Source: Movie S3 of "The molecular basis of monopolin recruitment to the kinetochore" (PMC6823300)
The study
The authors examine how the monopolin subunit Csm1 binds the kinetochore protein Dsn1, and test Dsn1 point mutants in budding yeast (Saccharomyces cerevisiae) meiosis.

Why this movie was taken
It is a representative example of the Box 2 mutant DSN1-E90K N94K D97K, in which three polar residues are changed to lysine. Sporulating cells were imaged live after about 2 h in sporulation medium. Cyan is CEN5-GFP, marking the centromere of chromosome V on only one of the two homologs (heterozygous). Red is Mtw1-tdTomato, labelling kinetochores and used to follow progress through meiosis; the main text says these strains also carry Pds1-tdTomato, used as an anaphase I marker. Two cells are labelled A and B in a single field. Frames are maximum projections of 8 z-planes with adjusted contrast. Stills from this type of experiment are 15 min apart; the interval here is not stated. The scale bar and clock are too small to read reliably.

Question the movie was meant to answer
Where do the CEN5-GFP signals go relative to the kinetochore signals as cells A and B progress through meiosis?

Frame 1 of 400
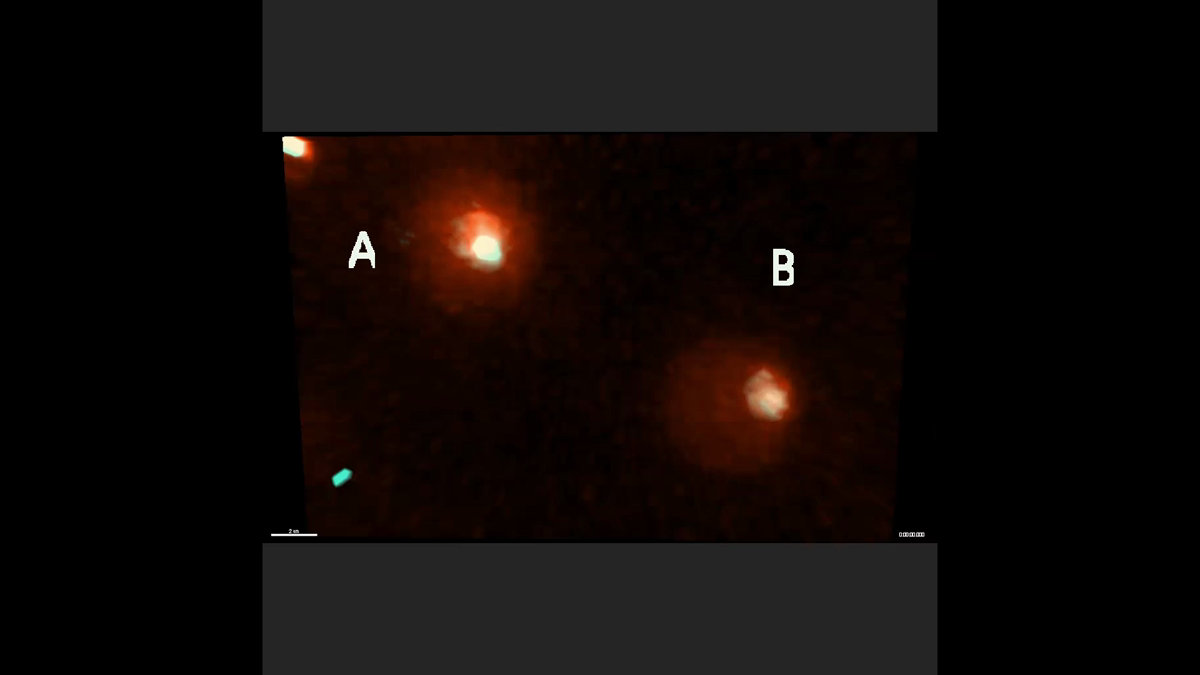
These are diploid budding yeast cells entering meiosis, where one round of DNA replication is followed by two divisions. In meiosis I, homologs must separate while sister chromatids stay together. Monopolin (Csm1, Lrs4, Mam1 and the kinase Hrr25) makes this possible by joining the two sister kinetochores so that they attach to microtubules from the same pole. Csm1 docks partly on Dsn1, a subunit of the Mtw1 complex, and the three lysine substitutions here alter a Dsn1 segment implicated in that contact. Because only one chromosome V homolog carries CEN5-GFP, its sisters report the result: both should go to one kinetochore mass at anaphase I if they co-orient, whereas dots in both masses would mean that they were pulled apart.

Neither cell has visibly divided its chromosomes yet. Cells A and B each hold a single compact Mtw1 mass with CEN5-GFP overlapping it, so the tagged sisters are unresolved, as expected before anaphase I. In A, CEN5 forms an intense spot at one side of a broader tdTomato patch, which may include nuclear Pds1, the securin that is degraded at anaphase onset. Since Mtw1 and Pds1 share a fluorophore, I can't separate them, or tell prophase from metaphase I, from this frame alone.

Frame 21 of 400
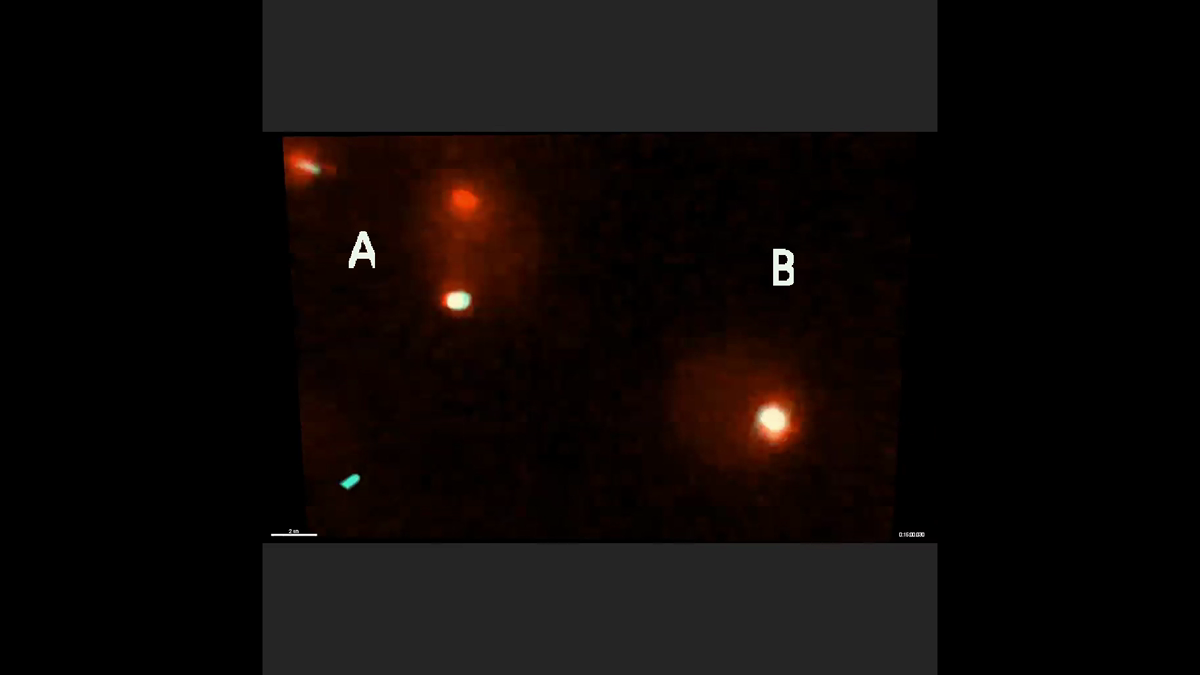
Cell A has gone through anaphase I: the spindle has drawn its kinetochores into two compact Mtw1 masses, about 4.4 µm apart within the cell. CEN5-GFP sits on only one mass, with no detectable dot on the other, so the tagged sisters travelled together. That fits sister co-orientation, with enough monopolin function here despite the Dsn1 lysines. It isn't proof, because sisters that missegregate can also end up at the same pole by chance. A's broad tdTomato patch has shrunk by more than half, to about 3 µm² of bright signal, leaving a weaker glow around and between the masses, while B's patch is unchanged. A drop in only the dividing cell is consistent with securin (Pds1) destruction releasing separase to cut arm cohesin, though kinetochore compaction contributes too. The separation falls between consecutive time points, so its speed isn't resolved.

Cell B still has one undivided mass. Its kinetochore and CEN5 signals have tightened into a bright, round focus, perhaps as kinetochores gather on a short meiosis I spindle. B therefore lags A and can't yet report how its sisters are oriented.

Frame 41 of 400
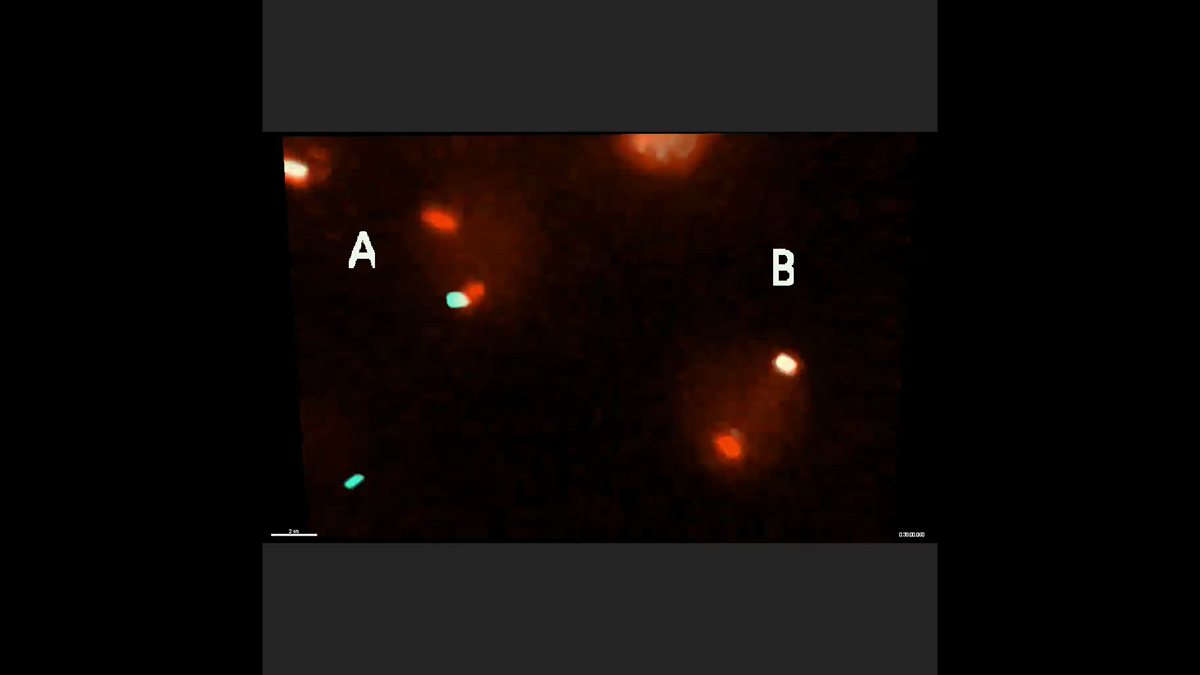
Cell B has now carried out anaphase I, one time point after A (about 15 min, if I read the small clock correctly). Its single focus has become two well-separated Mtw1 masses, and almost all the CEN5-GFP lies on one of them. B's tagged sisters therefore appear to have gone to the same pole, a second case consistent with co-orientation despite the Dsn1 lysines. A faint pale patch beside the other mass is far weaker than the main dot, and I wouldn't call it a separated sister.

In A, CEN5 remains with the same kinetochore mass, so the meiosis I outcome holds. The two masses lie somewhat closer together and look elongated, with CEN5 offset to one end of its mass. Probably the anaphase I spindle has disassembled and kinetochores are being captured by short meiosis II spindles, although tilt in the projection could also shorten the distance. A's sister centromeres still form one unresolved dot, so meiosis II segregation isn't yet visible.

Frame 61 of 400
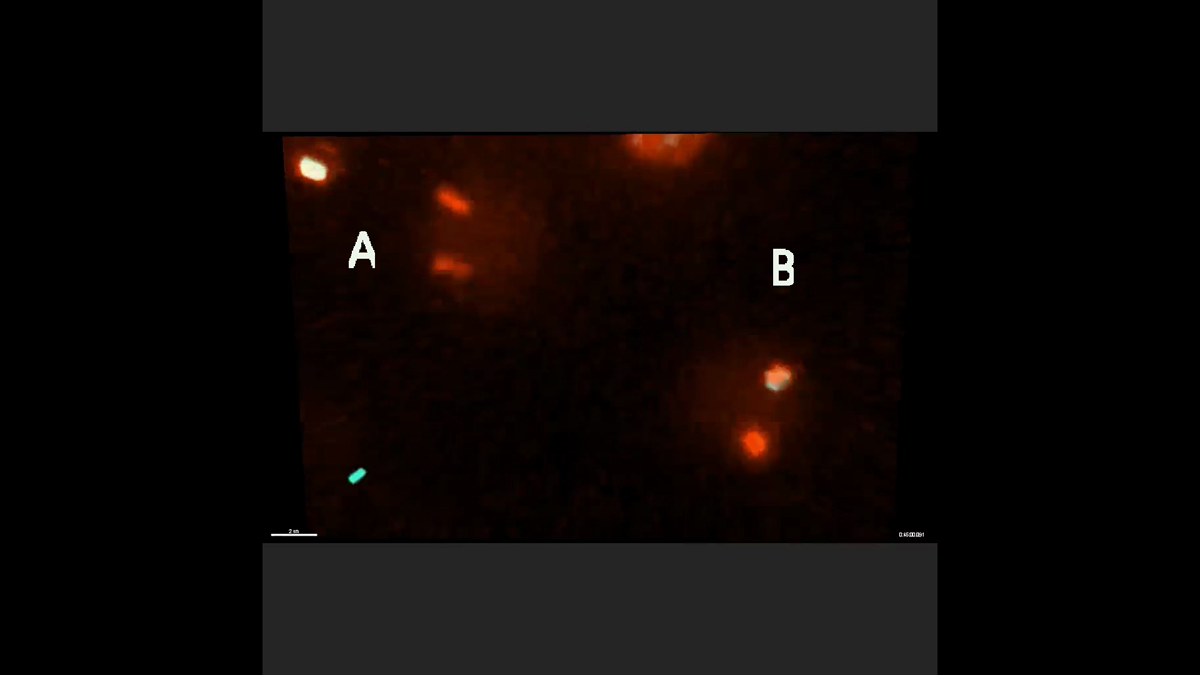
Both cells now appear to be between the divisions or entering meiosis II. B's two Mtw1 masses have moved closer together by roughly a third, as A's began to do one time point earlier. This probably reflects disassembly of the long anaphase I spindle, although rotation in the projection could contribute. CEN5-GFP remains on the same B mass, dimmer and slightly offset, with no clear dot on the other, so B's single-pole meiosis I outcome holds.

In A, both Mtw1 masses are elongated and the formerly CEN5-bearing one looks faintly two-lobed. Its kinetochores may be spreading along a short meiosis II spindle, where sister kinetochores must now attach to opposite poles, but distinct poleward sets are not resolved. A's CEN5-GFP has disappeared, yet its Mtw1 remains; the tagged centromeres have more likely left the imaged depth or fallen below the display threshold than been lost. A therefore cannot report sister segregation here.

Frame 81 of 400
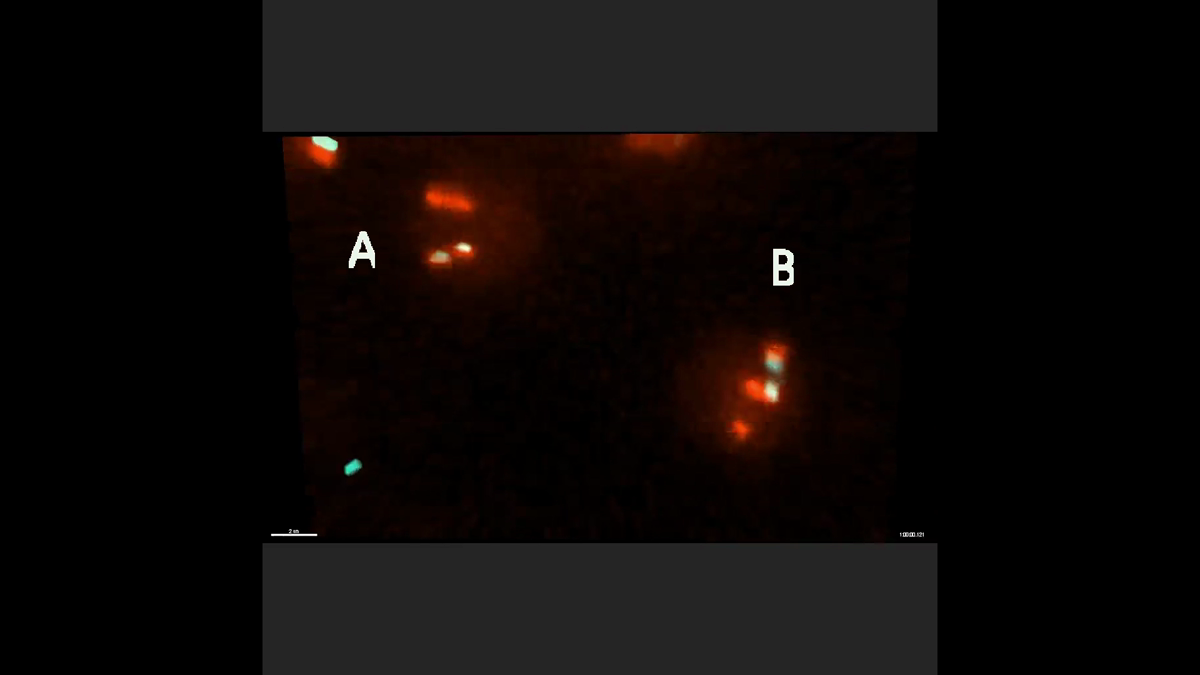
Both cells are now pulling sister centromeres apart on meiosis II spindles, where sister kinetochores attach to opposite poles. In A, CEN5-GFP has returned as two dots, one on each lobe of the mass that carried it after meiosis I, so the tagged centromeres had not been lost. The partner mass is a longer Mtw1 bar without CEN5, as if its kinetochores are also spreading along a spindle. This could be stretched metaphase II or early anaphase II.

B has gone from two Mtw1 masses to about four within one 15 min step, catching up with A. Two carry CEN5-GFP and two do not, although the inner CEN5 dot abuts an untagged mass, so that boundary is uncertain.

Finding both sisters within one meiosis I product is stronger evidence, clearest in A, that they co-segregated at the first division despite the Dsn1 lysines. Two cells cannot exclude a partial defect or same-pole segregation by chance.

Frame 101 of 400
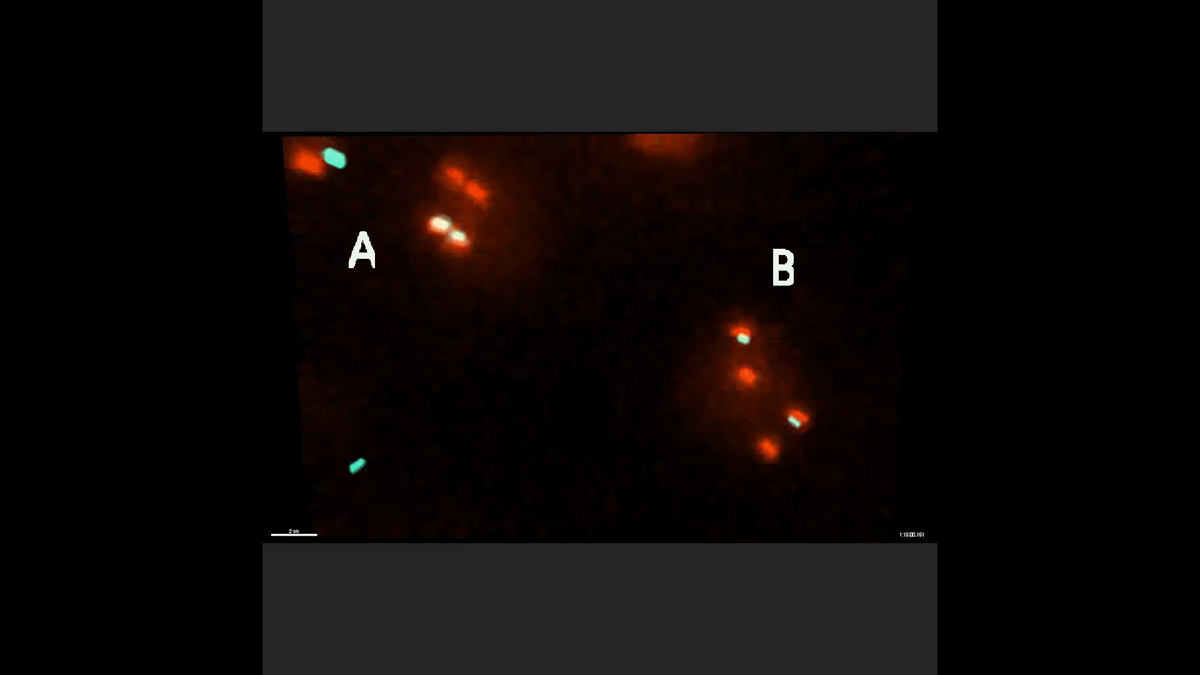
Cell B has gone through anaphase II: its spindles have pulled the kinetochores into four compact, well-separated Mtw1 masses, one for each meiotic product. CEN5-GFP marks exactly two, one dot each, and the gap between them has widened more than threefold in one 15 min step. The inner CEN5 dot that abutted an untagged mass now clearly has its own Mtw1 signal, which settles that uncertainty. The four positions alone could be paired differently, but because CEN5 lay in a single mass after meiosis I, the two tagged masses are best read as opposite ends of one spindle, with the untagged pair roughly parallel beside it.

Cell A has not elongated its spindles. Its untagged bar now resolves into two lobes, matching the CEN5-bearing pair, yet the CEN5 dots are no farther apart. A is probably still in metaphase II with sister centromeres stretched under tension, so the early anaphase II I allowed earlier now looks less likely, and B has overtaken it.

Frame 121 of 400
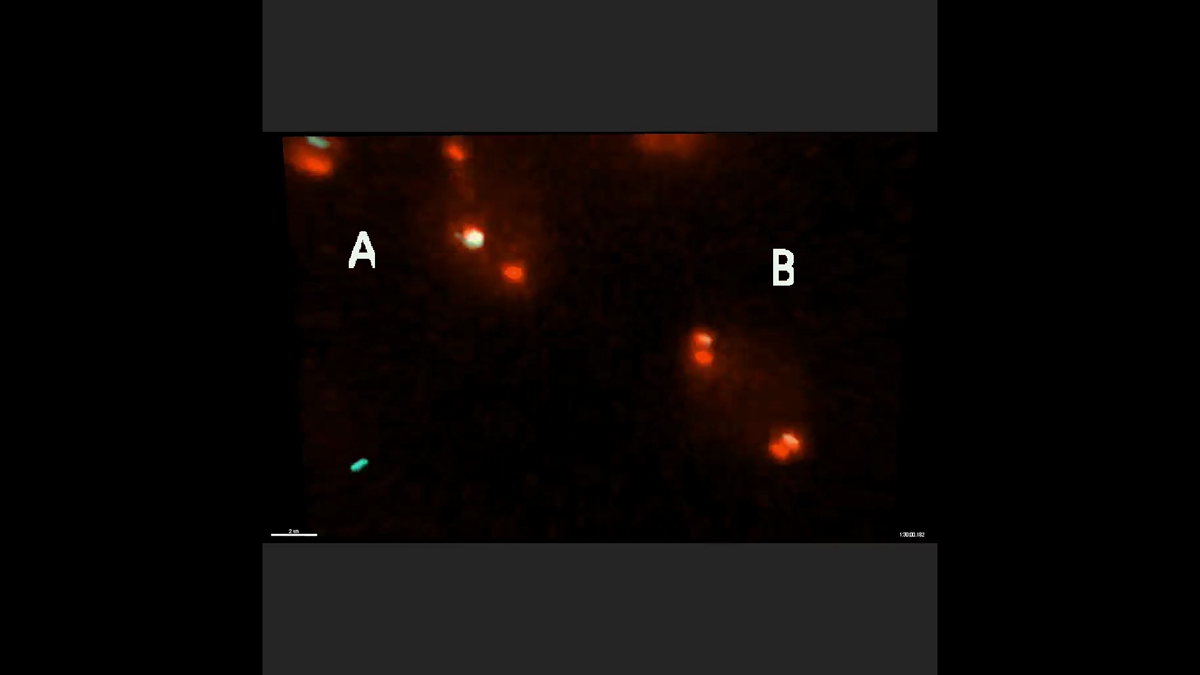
Cell A has now apparently entered anaphase II, one 15 min step after B. Its short paired kinetochore clusters have given way to compact Mtw1 masses spread over about 6 µm, which supports the metaphase II reading of the last frame. Only three masses are clear, and CEN5-GFP lies on the middle one with a faint side extension. A dim tdTomato strand trails from the outer mass nearest the field edge toward the tagged one, perhaps lagging kinetochores or a faint fourth product. Perhaps the outer two masses are the ends of the untagged spindle, while the tagged spindle is tilted along the viewing axis so that its ends overlap in the maximum projection. A fourth mass outside the field or below detection, or meiosis II sister nondisjunction, would also fit, so A's sister segregation is unresolved here.

B's spindles have probably elongated further. Its tagged masses are about a third farther apart, and the untagged pair has separated by more than half again, although cell rotation may contribute. Each end now holds one tagged and one untagged mass side by side, as expected for two parallel meiosis II spindles, with CEN5 dimmer but still in two products.

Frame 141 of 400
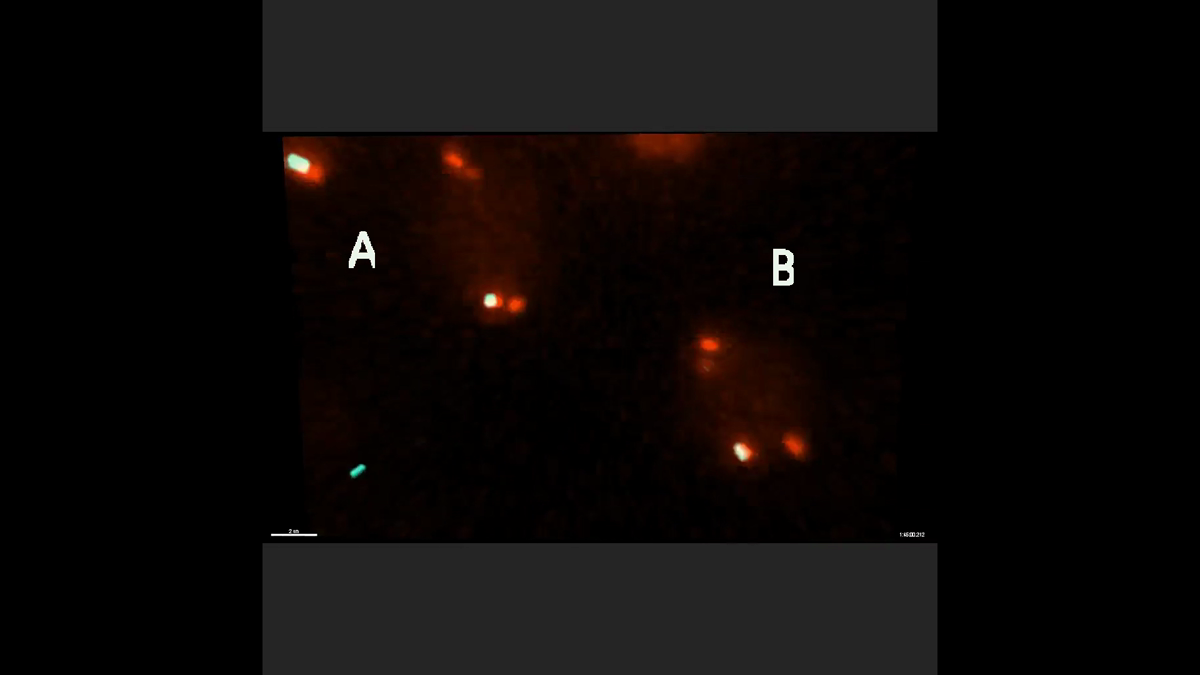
Both cells now have the four-product arrangement of completed meiosis II, with kinetochores gathered as two pairs at opposite ends. In A, four compact Mtw1 masses replace the three seen before, and the pairs lie about 6 µm apart, so the earlier count probably missed a mass that was overlapping or out of depth. CEN5-GFP is clear on only one of the four. The sisters had already occupied opposite lobes of one spindle, so a dim or out-of-depth partner in the weaker far pair is plausible, but meiosis II nondisjunction isn't excluded.

In B, the tagged and untagged masses have exchanged positions at both ends, as expected if the cell or its nuclei rotated, and one pair has spread to over 2 µm. CEN5 is bright there; at the other end only a pale speck marks a faint Mtw1 mass, probably the tagged sister sinking out of depth. B's earlier two dots still establish equational segregation. Probably the spindles are disassembling and letting the nuclei move apart, though no spindle is labelled.

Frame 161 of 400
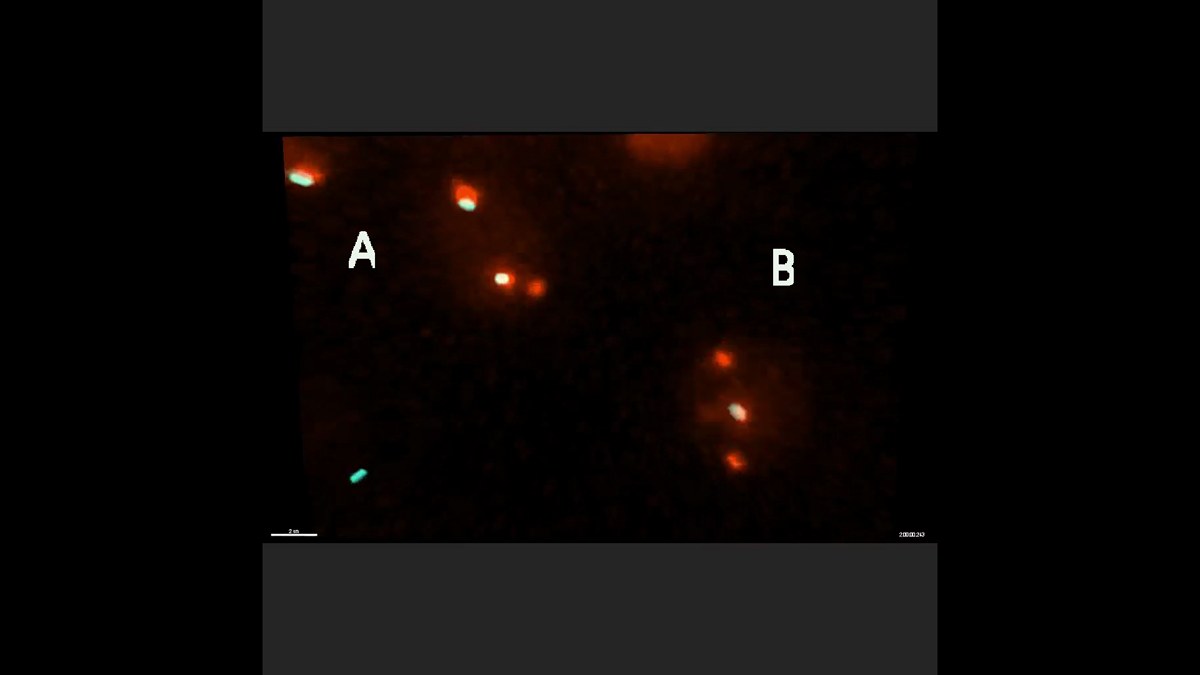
Both cells have probably left anaphase II. With the long spindles disassembling, their four nuclei drift toward a compact, three-dimensional tetrad, as products do when prospore membranes enclose them in budding yeast. In A, the two ends have come about 30% closer, from roughly 6.2 to 4.4 µm, although tilt could contribute; B's outermost masses are also nearer together. No membrane or spindle is labelled, so the cause is inferred.

A's tagged sisters are now both accounted for. CEN5-GFP lies on one mass of the near pair and at the edge of the brighter far mass, where two products probably overlap. This makes the meiosis II nondisjunction I left open for A unlikely: the sisters stayed together in meiosis I and separated in meiosis II.

B shows only three distinct masses, with CEN5 on the middle one. A faint tdTomato patch beside it may be the fourth product out of depth, perhaps the other tagged one. Since B's two tagged products were clear earlier, this doesn't change its outcome.

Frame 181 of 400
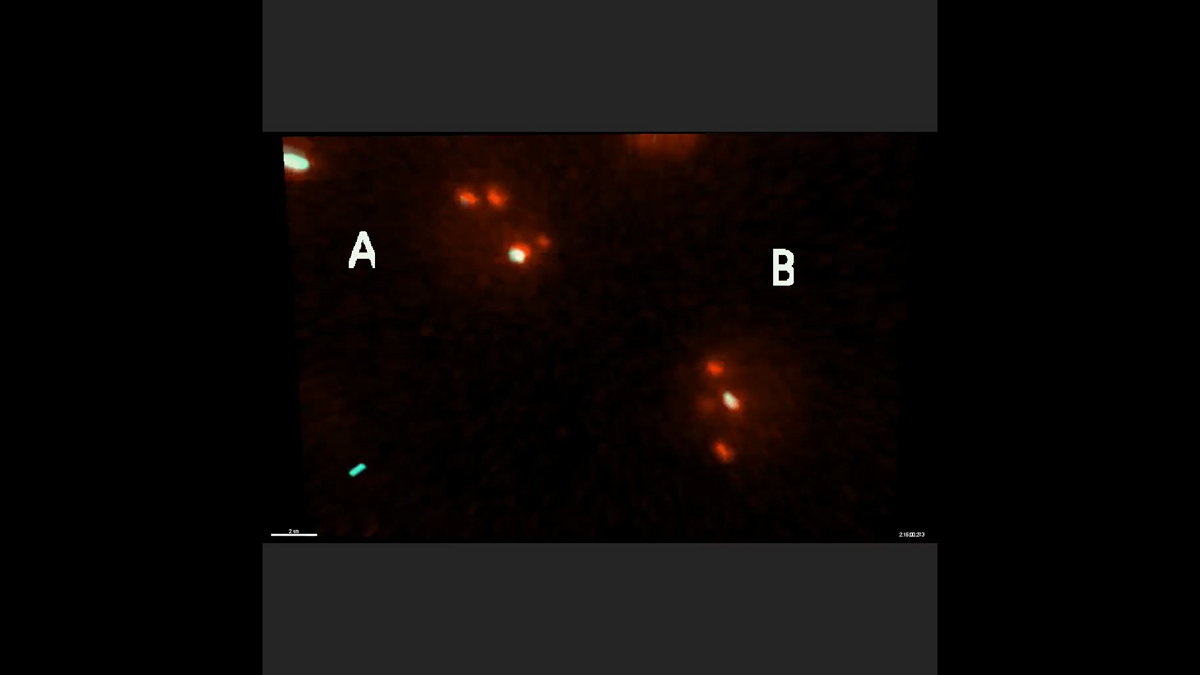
Both cells continue to gather their four meiotic products, probably packing them into a tetrad after meiosis II. In A, the two pairs of kinetochore masses come closer by about a third, to roughly 3 µm, and B's outer masses by about a fifth. Because this contraction continues in both cells over another 15 min step, spindle disassembly and spore packaging are more likely than tilt alone, although neither process is labelled.

A's bright far mass has resolved into two Mtw1 masses, confirming that two products had overlapped there. One carries a faint CEN5-GFP speck, while the near tagged mass remains bright. The tagged sisters therefore still appear to be in separate products, the second one probably dim because of depth.

In B, the faint patch beside the CEN5-bearing mass has become a weak but discrete focus, supporting its reading as the fourth product and giving a diamond-like layout. It shows no clear CEN5-GFP, so B's second tagged sister can't be placed now.

